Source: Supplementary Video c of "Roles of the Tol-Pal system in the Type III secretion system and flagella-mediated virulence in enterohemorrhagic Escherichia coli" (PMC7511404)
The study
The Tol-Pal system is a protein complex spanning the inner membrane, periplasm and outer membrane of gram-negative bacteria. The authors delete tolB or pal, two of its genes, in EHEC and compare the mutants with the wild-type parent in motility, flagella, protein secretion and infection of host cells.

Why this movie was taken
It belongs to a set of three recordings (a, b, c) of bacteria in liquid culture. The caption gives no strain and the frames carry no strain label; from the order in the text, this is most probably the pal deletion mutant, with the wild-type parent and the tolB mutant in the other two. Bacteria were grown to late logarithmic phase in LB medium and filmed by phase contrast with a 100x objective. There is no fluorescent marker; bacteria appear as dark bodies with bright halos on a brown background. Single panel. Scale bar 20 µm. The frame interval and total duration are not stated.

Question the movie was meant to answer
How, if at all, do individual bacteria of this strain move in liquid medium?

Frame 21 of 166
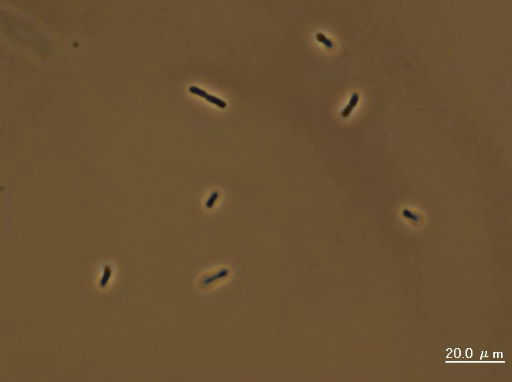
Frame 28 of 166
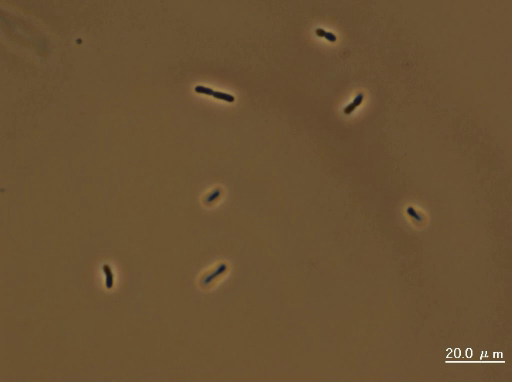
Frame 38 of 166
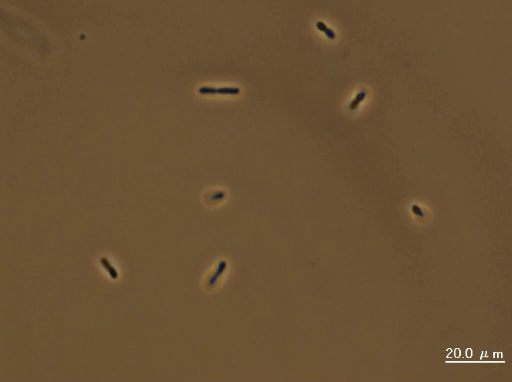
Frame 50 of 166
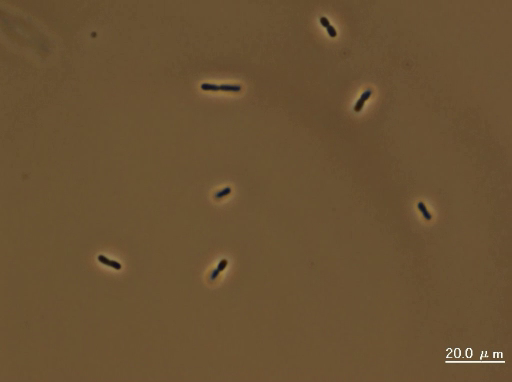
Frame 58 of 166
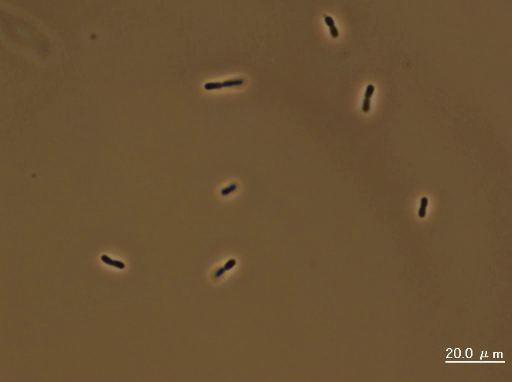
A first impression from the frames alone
Two clocks disagree: passive jitter implies slow frames, but the swimmers in recording a imply faster ones. My summary inferred about 0.3-0.7 s per frame by assuming the rods are passive in water. It also reported runs of about 2-3 µm per frame in recording a. If both recordings share a frame interval, that interval makes the swimmers only about 3-10 µm/s. If the swimmers instead run near the textbook 20 µm/s, frames are about 0.1-0.15 s apart, and the jitter here would be several times larger in diffusivity than passive rods should show. So either this EHEC swims slowly, the intervals differ, or the rods carry extra motion from flow, tracking error or motors turning without useful thrust. The passive reading is therefore partly circular, because the clock was fitted to it. A strain that keeps torque but loses runs would be new information for the Tol-Pal question.

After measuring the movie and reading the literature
Clock conflict probably comes from the scale bar
The apparent clash between slow-looking swimmers and lively drifting mutants most likely arises because the movies' 20 µm scale bar really spans about 10 µm, after which ordinary thermal jiggling and ordinary E. coli swimming roughly fit one frame rate, although this could not be checked against a calibration image.

The first reader saw that two ways of guessing the frame interval disagree. If the non-swimming rods are only jostled by water, frames look about half a second apart, but then the swimmers in recording a are oddly slow. I tracked all three recordings to see which side gives way. No timestamp, micrometer image or flagella-less control exists in the files, so the answer is an inference.

At the printed scale the conflict is real. Seven of seven rods in the main movie, after drift removal, spread at 0.29-0.64 px² per frame, giving 0.46 s per frame from translation and 0.65 s from rotation. Seven automatic swimmer tracks in a move 5-9 px per frame with persistent direction, only about 4-8 µm/s on that clock. Thirteen non-swimmers in a itself give 0.78 s, so unequal intervals between files cannot remove the conflict.

The overlooked fact is cell size. Against the "20 µm" bar, 30 of 30 cells across the three recordings are 1.5-1.95 µm wide; published profiles reach about 1 µm. The paper names a 100x objective and a DP71 camera; from general knowledge of its chip, a directly coupled field would make the bar about 10 µm, though a 0.5x adapter would nearly rescue it. The passive clock scales with the cube of pixel size and inferred speed with its inverse square. At 0.171 µm/px cells are about 0.9 µm wide, frames are 0.06-0.1 s apart, and swimmers run at about 15-29 µm/s, near a cited 29±6 µm/s. Fig. 2a carries the same bar and an image matching Video b.

Passivity can be tested without clock or scale, because shape ties turning to wandering. The clock ratios are 1.34, 1.11 and 0.86 in c, a and b; simulated rods for c with doubled translation alone give 0.37-0.65. A several-fold translation-only excess in c is therefore excluded. But c is not perfectly passive by my own tests: the turning ratio is above theory in 7 of 7 rods, just outside the simulated passive range of 0.75-1.25, and along-axis spreading is high in 6 of 7 (median 1.78, p = 0.023). The latter is not significant in a or b. One inert dot of uncertain size also allows up to about twofold excess. Tilt, orientation error or uneven image motion could cause these; residual motor activity is untested.

The paper reports, in words, less motile mutants, and shows absent FliC and few flagella, which suits mostly passive rods. The first reader's caution about circularity was sound, but its three alternatives omitted the likeliest one. I score this as a probable calibration artefact (about 70%), not new Tol-Pal biology.

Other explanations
A. Bar right, frames slow (0.4-0.8 s), EHEC swims at only about 4-8 µm/s (13%). For: the printed bar; a 0.5x adapter is possible. Against: needs 30 of 30 cells, all three recordings, to be 1.5-1.95 µm wide.
B. Frame intervals differ between recordings (5%). For: the a/c clock ratio is 1.7. Against: near-equal file lengths (165, 166, 166); two stationary camera specks near (345,54) and (407,65), both in each of a, b and c, show a shared optical path. Also a's own 13 non-swimmers give 0.78 s, so a's swimmers look slow on a's own clock; different intervals cannot remove the conflict at the printed scale.
C. Rods carry motor-driven or other non-thermal motion (10%). For: along-axis excess in c in 6 of 7 rods (p = 0.023), rotation excess in 7 of 7; one inert dot of uncertain size gives 0.03-0.046 s against the rods' 0.063 s for assumed diameters of 3-5 px, leaving room for 1.4-2x. Against: no runs, exponent near 1, FliC undetectable in the pal mutant, not significant in a or b, small sample, uncorrected for testing three movies; lab-frame step variance in c is also uneven (0.90 in x, 0.69 in y), and tilt or orientation error could contribute. It can be true together with the scale error.
D. Flow or tracking error alone (2%). Drift is real (0.55 px/frame in c) but subtracted; the common-mode part is 0.067 of 1.62 px².

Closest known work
Nearest: PMC7511404 (opened), the source: same recordings, motility described only in words. What is left here is the measured mismatch and the oversized cells, a correction rather than new biology.
PMC6698795 (opened, keyword passages): same group, uropathogenic E. coli; same tol-pal motility defect, attributed to impaired flagellum synthesis; no match for video or DP71.
PMC8953051 (opened): review; tol/pal mutants make defective flagella; no single-cell motion in the passages read.
PMC12173490 (opened): cites wild-type E. coli at 29±6 µm/s; different strain.
PMC5320674 (opened): E. coli width profiles up to about 1 µm, with phase contrast reading larger than fluorescence.
PMC6742476 (opened): E. coli aspect ratio about 4.
PMC9069135 (listed in a check, not opened): Brownian motion of non-motile B. subtilis.
No paper on this scale or clock problem was found in 10 searches.

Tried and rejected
Lamp flicker as an absolute clock: residuals only 0.015-0.032 grey levels, no usable line. Frame repeats: nearly frozen lead-ins (main 1-16, b 1-8, a 1-5) and one low-change frame, 38, in a. Odd/even step alternation in main (1.4 against 1.0 px), probably from coding or irregular capture, should average out over longer lags but was not modelled. Inert specks as beads: one dark dot and several faint ones tracked, sizes not reliable. The first MSD script failed on missing orientations and was rewritten. Searches for DP71 frame rate and EHEC single-cell speed gave nothing usable.

